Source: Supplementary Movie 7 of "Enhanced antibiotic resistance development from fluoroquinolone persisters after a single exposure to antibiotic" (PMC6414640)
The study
The authors treat stationary-phase E. coli MG1655 with the fluoroquinolone ofloxacin (5 µg/mL, 5 h), remove the drug, and follow single cells on drug-free nutrient agar. They ask how cells respond during recovery, and what the DNA-damage (SOS) response does in it. Persisters are the cells that survive treatment and can grow again.

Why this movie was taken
It shows ofloxacin-treated cells of the lexA3 mutant, whose LexA repressor cannot be cleaved, a step needed to switch on the SOS response. Wild-type, ΔrecA and untreated cells were filmed separately for comparison. Cells carry a plasmid with GFP under the recA promoter (PrecA-gfp), a reporter of SOS induction. Single panel: phase contrast in grey, GFP overlaid in green. Images every 12 min; 35 frames in the file. No clock or scale bar is visible in the first and last frames. Representative of two biological replicates.

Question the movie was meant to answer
When SOS induction is blocked, do treated cells change in length, reporter fluorescence or appearance during recovery, and do any divide and form colonies?

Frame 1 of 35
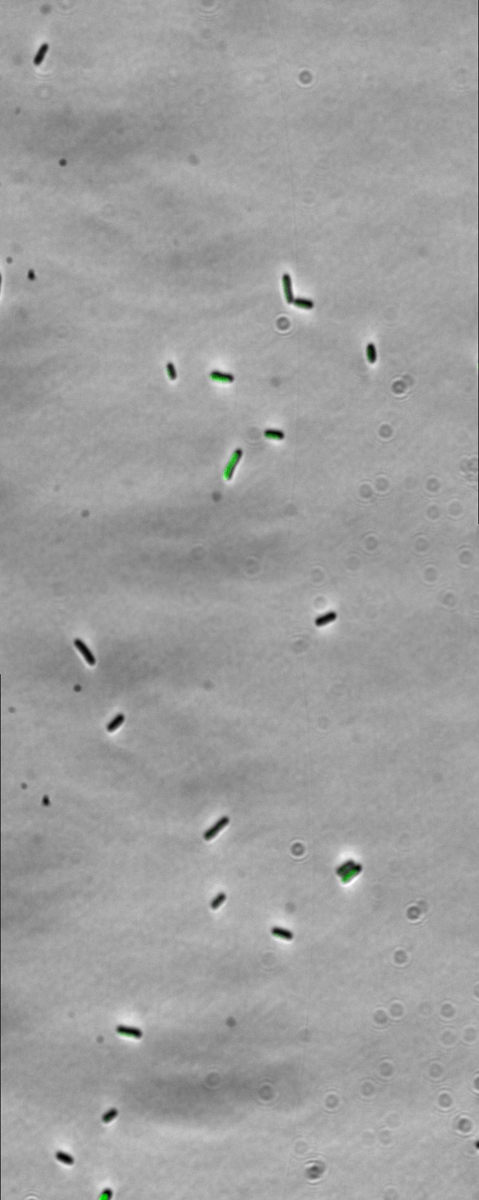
These are single *E. coli* cells just moved from starvation plus ofloxacin to drug-free nutrients. Ofloxacin traps gyrase and topoisomerase IV on cut DNA, and when replication and transcription restart, those complexes can become double-strand breaks. Normally RecA filaments on the exposed single-stranded DNA trigger LexA to cleave itself, releasing repair genes, recA itself and the division inhibitor sulA, so a damaged cell can repair while it elongates without dividing. LexA3 cannot be cleaved, so these cells still have basal RecA but should not be able to raise the SOS genes. The movie asks whether they can still grow, filament, or divide into colonies.

At the start the population looks dormant: about twenty short, mostly isolated rods, with no filaments or microcolonies, as expected of stationary-phase cells. All are phase-dark, so they have kept dense cytoplasm and show no sign of lysis, though that does not prove they are viable. PrecA-gfp is faint in most cells and clearly brighter in a few, including one of the longer rods. With LexA locked on, this probably reflects leaky transcription, plasmid copy number or stable GFP made earlier, rather than induction. GFP lies along the same side of each cell, suggesting channel misalignment rather than localized protein.

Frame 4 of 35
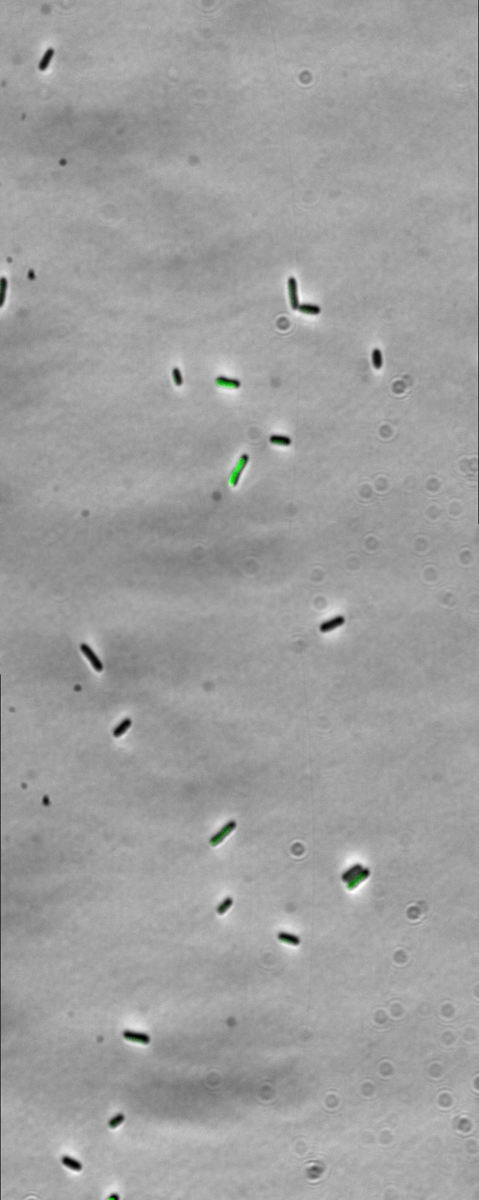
Over these 36 minutes the population mostly stays in lag: rods keep their dense, phase-dark cytoplasm, and none divides, filaments or lyses. Leaving stationary phase means rebuilding ribosomes and metabolism before much growth can occur, so this quiet does not yet separate persisters from dying cells. A few rods may be waking, since one isolated cell looks slightly longer by now, while its neighbours keep their length.

The clearest change is in one of the longer rods, where PrecA-gfp rises from barely detectable to modest and fills most of the cell. It has probably resumed transcription and translation, or is maturing GFP already made. Because LexA3 cannot be cleaved, basal output from the recA promoter, which is leaky even when repressed, on a multicopy plasmid is a likelier source than true SOS induction. There is no population-wide rise, as expected if the SOS switch is blocked, though it is still early to judge.

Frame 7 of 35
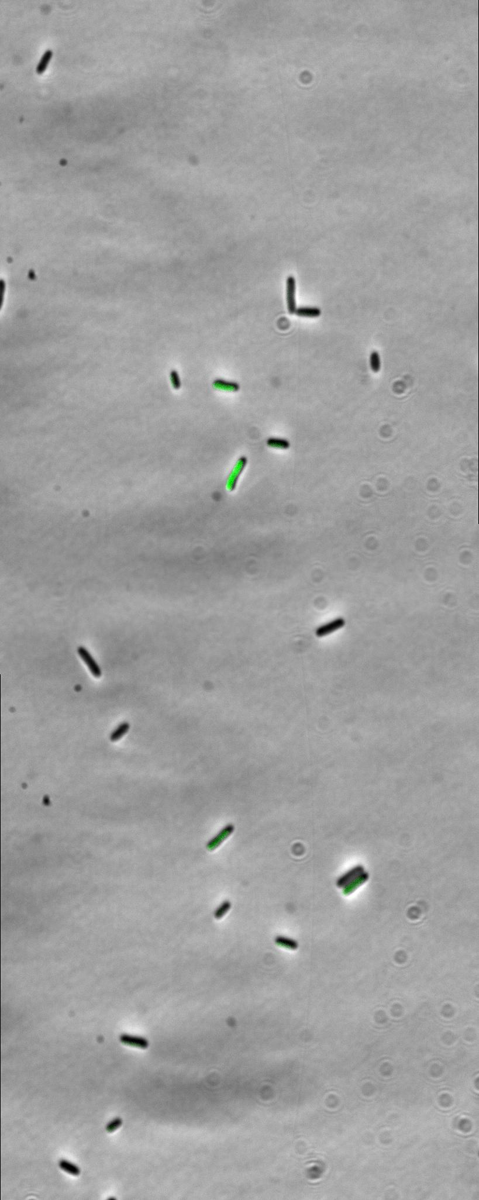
Some cells are now leaving lag and beginning to grow, slowly and unevenly. The two touching rods that form an L, the adjacent side-by-side pair and a few of the longer isolated rods have each lengthened slightly and gradually, while several of the shortest cells keep their size. None has divided or filamented. This growth implies that envelope synthesis has resumed in those cells, so neither ofloxacin damage nor an uncleavable LexA prevents the first step of recovery. It does not yet show that their chromosomes can be replicated and separated.

PrecA-gfp creeps up only in cells that already carried signal, including the brightest rod and one member of the side-by-side pair; its partner stays almost dark. The L-shaped pair loses its faint signal as it lengthens, perhaps by dilution, although a small channel shift could contribute. This patchiness still fits variable basal expression better than a shared SOS response. No cell has visibly lysed.

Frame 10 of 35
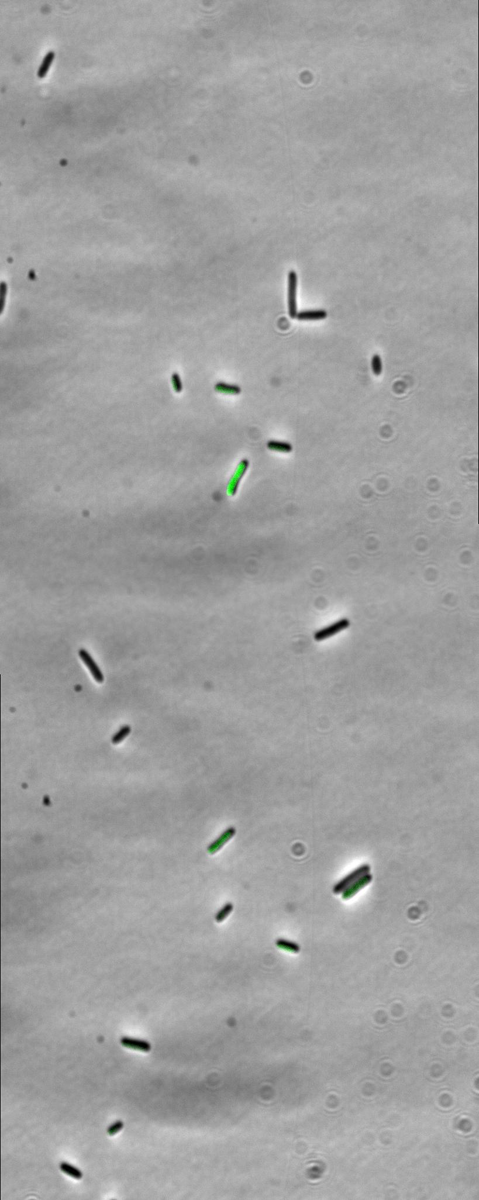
Recovery is splitting the population into cells that have resumed growth and cells that have not. Over these 36 minutes the side-by-side pair and an isolated rod each lengthen by about a quarter, and the two rods of the L-shaped pair by about 15–20%. Several others, including the uppermost and lowest rods, grow by about a tenth, while roughly a third of the cells do not measurably lengthen. The growing cells are evidently making new envelope and biomass, but none shows a clear constriction or divides. Because LexA3 should keep sulA repressed, this elongation needs no SOS division block. It may simply be growth before a first division, or unresolved chromosome damage may be delaying septation; length alone cannot yet tell.

PrecA-gfp shows no shared induction with growth. In the side-by-side cell that carries it, total signal stays level while the cell lengthens, so its concentration falls, as dilution without new synthesis would predict. The short rod beside the brightest cell stops nowhere near growth yet loses about half its signal, where bleaching or turnover is likelier. The brightest cell stays bright yet elongates by less than a tenth, so reporter level does not track recovery. No lysis is visible.

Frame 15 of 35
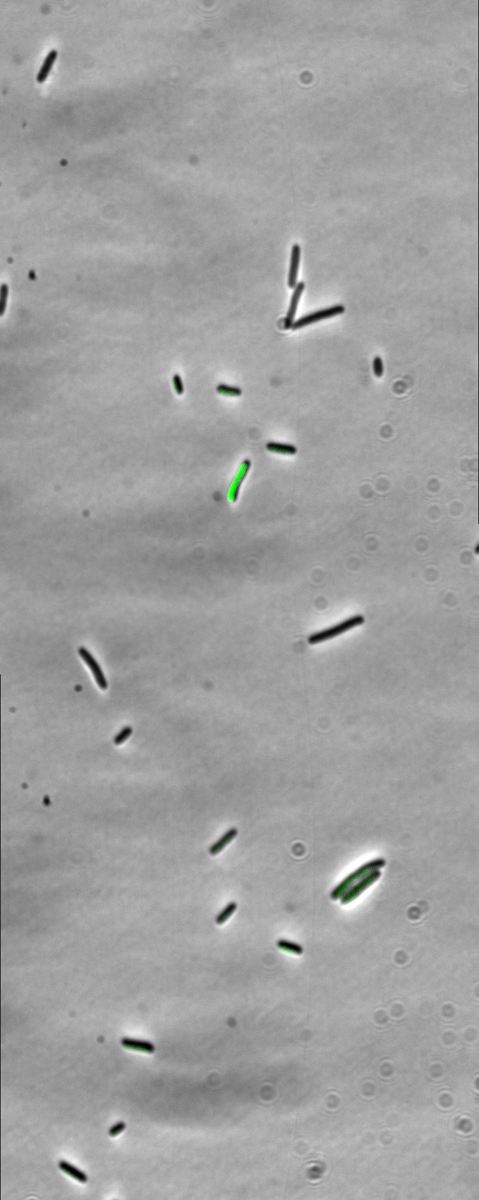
One cell has now passed the key test: the longer rod of the L-shaped pair nearly doubles in length over this hour, forms a mid-cell septum about halfway through, and separates into two similar daughters. Both daughters keep lengthening as they slide past each other. An intact SOS switch was therefore not needed for this cell to resume growth and divide. It may have carried few or no lethal breaks, or basal RecA and constitutive repair may have sufficed. Whether both daughters inherited a complete chromosome will show in later divisions.

Its partner, the side-by-side pair and an isolated rod lengthen by about 50–60% without separating. With *sulA* expected to stay repressed, their delay could mean damaged or unsegregated chromosomes, or simply slower recovery. Growth is no longer confined to these few: the uppermost and lowest rods, two curved rods, the brightest cell and a short rod near the pair gain roughly 15–35%, while about a third of the field stays the same size.

The dividing cell shows almost no PrecA-gfp, and the brightest cell is among the slower growers. In the last 24 minutes the signal of the side-by-side pair roughly doubles and appears in both members. It is still faint and confined to two cells, so it is not a shared SOS response.

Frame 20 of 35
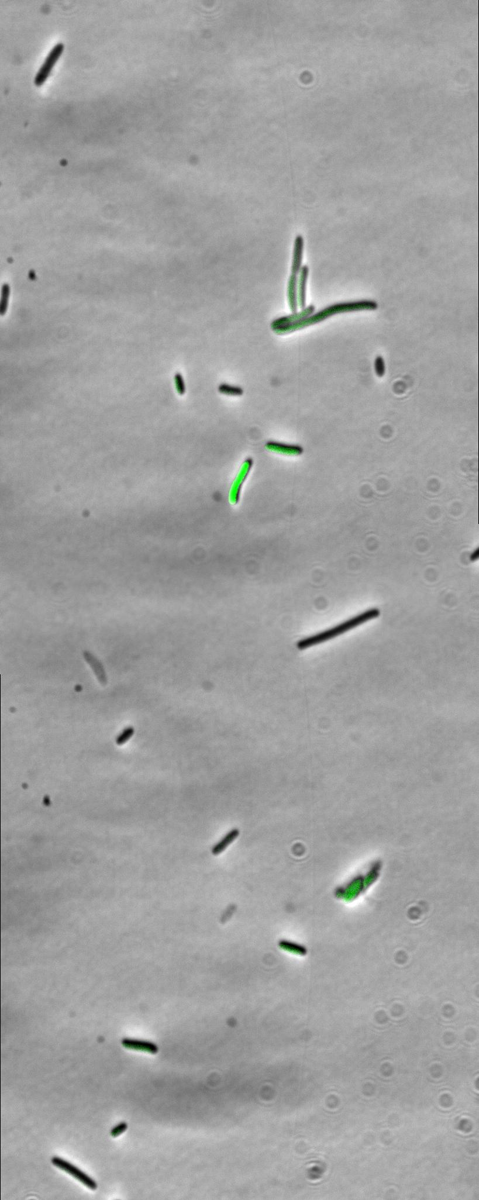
Fates now separate sharply: one lineage proliferates while other cells die. In the L-shaped pair's divided cell, the lower daughter has split again, about 45 minutes after the first division, and the upper one keeps lengthening with a mid-cell waist but has not separated. A second round of division suggests at least some intact chromosome copies were passed on without SOS induction. Its partner and the isolated long rod lengthen well past normal size without separating, and the uppermost and lowest rods follow more slowly. With *sulA* expected to stay repressed, that would point to SulA-independent blockage, perhaps unsegregated DNA.

Resumed growth did not ensure survival. The side-by-side pair shortens abruptly into a single outline and crumples within about 24 minutes. It has not emptied: the crumpled cells stay fairly dense and PrecA-gfp rises in a rounded body within them, so cell shape failed before the membrane let protein out, perhaps through wall damage. A curved rod and later a short rod instead turn phase-pale within one 12-minute step each, losing dense contents as expected of lysis. Both had been elongating. Unrepaired breaks are a plausible cause, not shown directly.

PrecA-gfp rises faintly across the dividing family and its partner, and modestly in one curved rod. This probably reflects basal expression as growth resumes; there is still no shared strong induction.

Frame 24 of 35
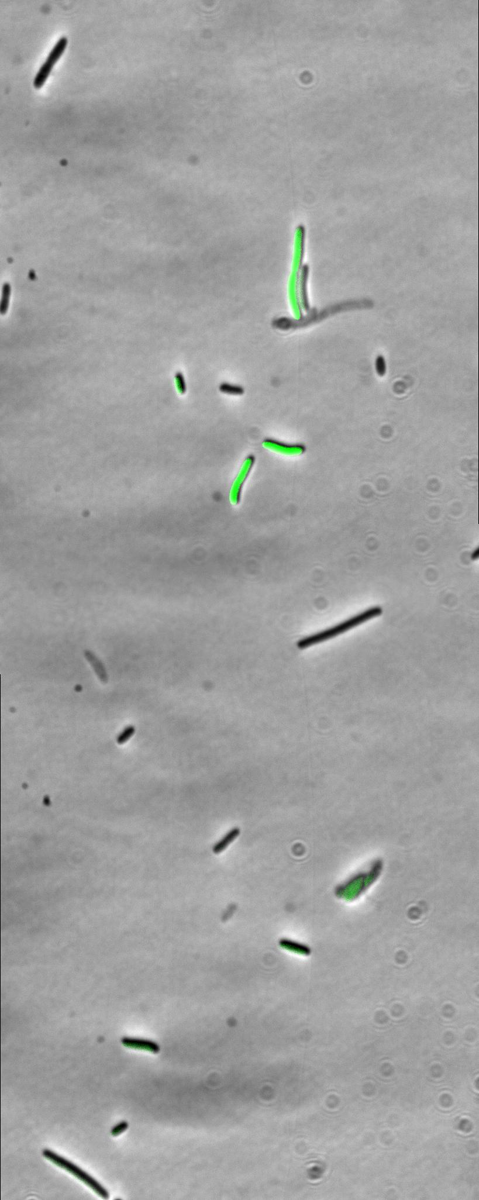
Death now reaches the only lineage that had divided. The long undivided partner and the short cell along its flank turn phase-pale together within a single 12-minute step and lose their PrecA-gfp signal, so the envelope failed and cytoplasm escaped; a dense round body remains at their shared end. These two met at the corner of the original L, so losing contents in the same step hints that they had never fully separated there. The short cell's own sister stays dense, which supports the second division as a real separation. Division therefore did not ensure a viable lineage, perhaps because chromosome damage persisted.

Before lysis, GFP climbed steadily in both, and it rises about fivefold in the surviving long upright cell, while its shorter neighbour stays dim in GFP though still dense. A curved rod more than doubles its signal. This exceeds the faint rise seen earlier; since LexA3 should stay bound, leaky expression from more plasmid copies, or GFP accumulating as division stalls, is my best guess.

The lowest rod grows by about half with little GFP, and the uppermost rod lengthens for about 24 minutes and then stops, whereas the isolated long rod has nearly stopped throughout. The crumpled pair keeps its GFP but begins to pale. No cell clearly divides.

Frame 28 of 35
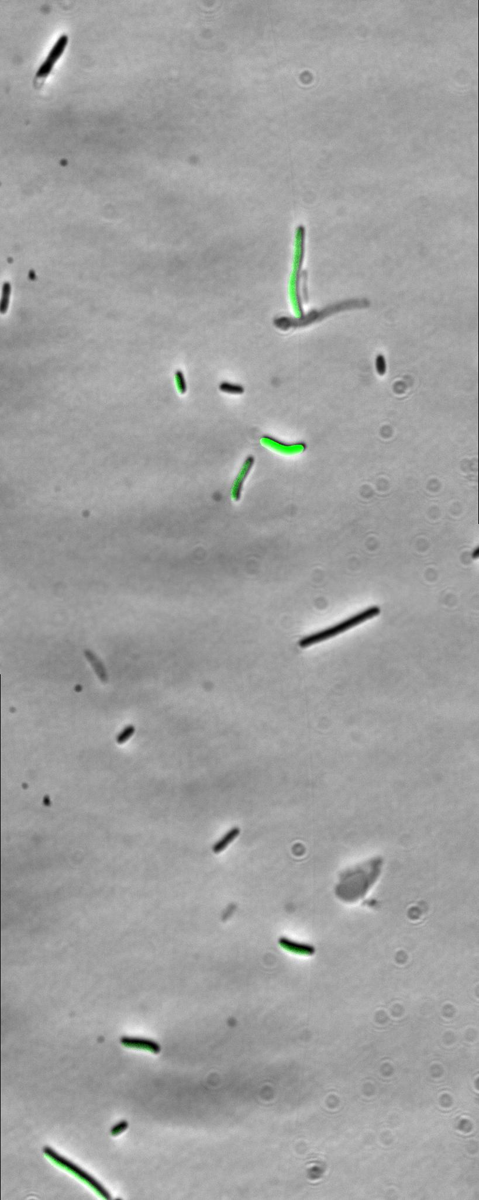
Envelope failure, not division, now dominates, and it reaches the last bright member of the family that had divided. Its short neighbour becomes a faint ghost within the first 12 minutes. The long upright cell has stopped elongating and loses PrecA-gfp progressively, by more than a third over the interval. Growth cannot be diluting it, and a nearby curved rod keeps brightening, which argues against general bleaching, so a slow leak is likely.

The other curved rod holds its signal for most of the interval, then loses about two-thirds of its GFP in the last 12 minutes while its density falls only slightly, suggesting permeabilization that lets protein out before the bulk of its contents. High reporter output therefore did not protect it. The crumpled pair follows a third course: its rounded body swells while its GFP drains away over the interval, and a small dense fragment is expelled, as if cytoplasm were bulging through a failed wall. In the uppermost rod, one pole turns pale while the rest becomes denser, perhaps cytoplasmic retraction or loss of a small polar compartment.

The lowest rod's PrecA-gfp rises about fourfold, so reporter can climb late without SOS induction; leaky expression remains the likeliest source. The isolated long rod and most non-growing short cells remain dense, and no colony is forming.

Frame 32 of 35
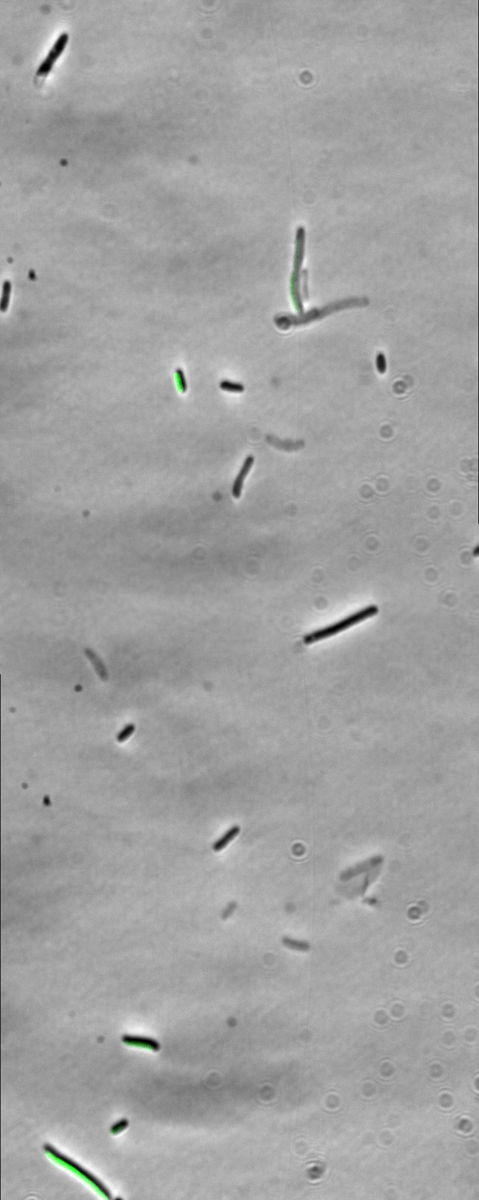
Cells keep dying one by one, now including the cell with the highest PrecA-gfp. That curved rod holds dense cytoplasm and strong signal for 36 minutes, then becomes a dim, GFP-free ghost within the last 12, so its envelope failed abruptly. A rod near the collapsed pair, which had nearly doubled in length, lyses the same way in the first 12 minutes. The swollen body of the collapsed pair then empties in a single step, leaving faint remnants, as expected when a wall-less bulge bursts. The partly emptied curved rod loses its remaining GFP in the first step but keeps intermediate density, as if soluble protein escaped while larger contents stayed. The long upright cell instead dims gradually, which still fits a slow leak.

The isolated long rod, dense but no longer growing, shortens by roughly a tenth, mostly in the last 24 minutes, and a small pale gap opens just behind one pole, whose tip stays dense. Loss of turgor or local cytoplasmic retraction would explain this, and it may precede envelope failure.

The lowest rod brightens further, and a tiny neighbour gains faint signal. Both fit leaky expression and show that reporter can still accumulate in some intact cells. No cell divides, and the short rods that never grew remain dense.

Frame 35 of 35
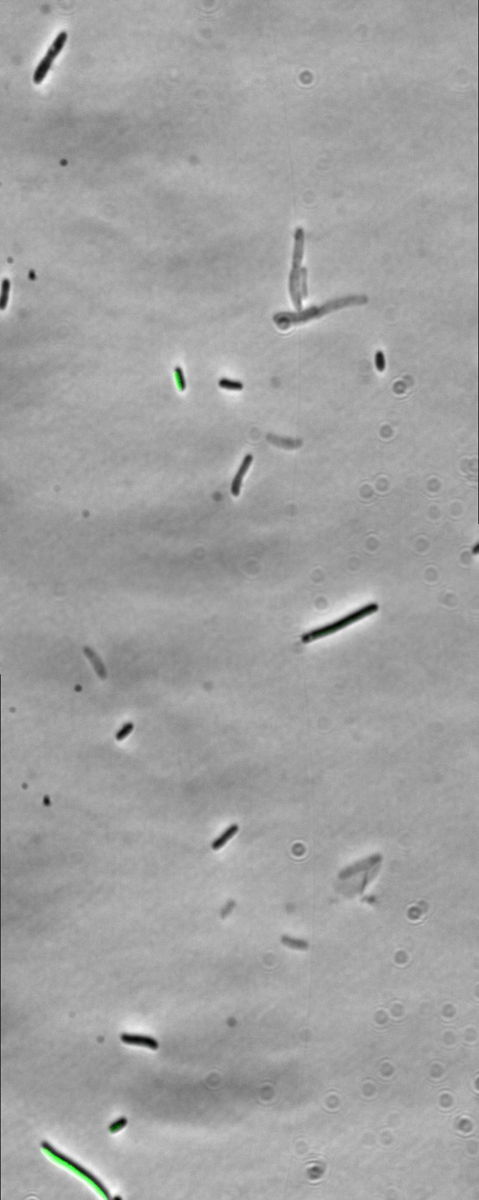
The system ends without a colony: no cell divides in the last 36 minutes, and most cells that had grown have failed or are failing. The long upright cell loses its last PrecA-gfp in the first 12 minutes, completing its leak, then pales further; it keeps more density than the palest ghosts, so larger contents may remain inside.

In the uppermost rod, dense contents hold back from the pale pole until the last step, then fill it as the whole cell becomes less dense and uneven. This weakens my earlier idea of a lost polar compartment and fits retracted cytoplasm re-expanding, probably as its membrane fails. The isolated long rod keeps its small gap behind one pole, and a faint signal appears along it in the last step.

One curved rod that had grown by about half loses two-thirds of its GFP in one step and the rest by the end, while staying dense. Other cells keep most of theirs over that first step, so bleaching is unlikely, and the loss is fast for turnover; a leak of small soluble protein, as in the partly emptied curved rod, fits better. The lowest rod stays bright and dense, the only strongly elongated cell without visible damage. The short rods that never grew are all still dense, so in this field envelope failure has followed growth. Resumed growth, and even two divisions, did not produce a lasting lineage without SOS induction, though the viability of the dense cells remains unknown.

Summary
Ofloxacin leaves gyrase and topoisomerase IV trapped on cut DNA, and restarting cells must repair the resulting breaks. With uncleavable LexA, they should have only basal RecA and constitutive repair, and *sulA* should stay repressed. For the first 36 minutes the short, dense rods mostly stay in lag. By about 72 minutes some elongate slowly, and eventually about 13 of 20 cells reach at least 1.5 times their starting length, while seven barely grow. One member of the L-shaped pair divides at roughly 2.3 hours, and a daughter divides again at about 3.1 hours. Its partner and two isolated rods instead reach more than four times their starting length without separating. Failure begins at about 3 hours: the side-by-side pair crumples, and two other elongating rods turn into pale ghosts. By 4.4 hours death reaches the L-shaped pair's family, and by 6.4 hours that whole family has lost its GFP and much of its density. PrecA-gfp varies between cells and rises late in some, but never across the population. Resumed growth therefore exposes a failure to sustain viable division, probably from unrepaired chromosomes.

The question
Length changes in most cells, but only a few become long, about four to seven times their starting length. PrecA-gfp shows no shared induction, although it rises strongly in several cells, most of which then lose it as their envelopes fail (frames 20–35). Appearance changes through crumpling, swelling, ghost formation and polar retraction (frames 16–35). One lineage divides twice (frames 12–17), but no colony forms by frame 35. The companion movies sharpen this. Untreated lexA3 cells divide within about 1.4 hours and cover most of the field by 4.8 hours, so the mutation alone does not block growth. Treated wild-type cells become far longer, up to about 20 times, and most of their cell area becomes bright (display gains may differ). They start dividing at about 6.2 hours and form packed colonies by 9.8 hours. Treated ΔrecA cells, like these, elongate and lyse without a bright response. The contrast implicates the SOS block, but this field holds about 20 cells, ends soon after wild-type division begins, and one long rod runs off its edge. Rare or late survivors could be missed; in related work with levofloxacin, lexA3 lowered persister levels about sevenfold among two-chromosome cells, with little effect in one-chromosome cells (PMC11077951).

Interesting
First, failure follows growth. Nine of the 13 cells that elongated lost density or GFP through envelope failure, three others show retraction, shrinkage or GFP loss, and only the lowest rod looks intact, whereas none of the seven non-growing cells lysed. Growth may convert hidden damage into death, or the non-growers may already be inert. I am confident of the pattern in this field only. Delaying growth after drug removal, with a viability dye, would test it.

Second, cells elongate beyond normal length although *sulA* should be repressed. Unsegregated DNA may block septation through nucleoid occlusion, in which SlmA antagonizes FtsZ over unsegregated nucleoids (PMC4117426). I am confident of the elongation, but not of its cause. Labelled nucleoids and FtsZ, plus *lexA3* Δ*sulA* and *lexA3* Δ*slmA* strains, would test this.

Third, PrecA-gfp climbs strongly in several cells despite LexA3. A recA-gfp fusion keeps basal expression, with rare bright cells, even without RecA (PMC2994835), so leaky expression, plasmid amplification or stable GFP could explain it. The rise is clear and its source uncertain. A constitutive reporter on the same plasmid and a chromosomal PrecA reporter would separate these.

Fourth, envelopes fail in different ways: some cells lose GFP and density within 12 minutes, some lose GFP but keep density, the long upright cell dims over more than an hour, and the crumpled pair swells into a rounded body that bursts. This could reflect leaks, rupture and wall failure. I am moderately sure that the modes differ. Propidium iodide, a membrane-potential dye and faster imaging would order the events, and prophage-deleted strains would test whether residual phage lysis contributes.

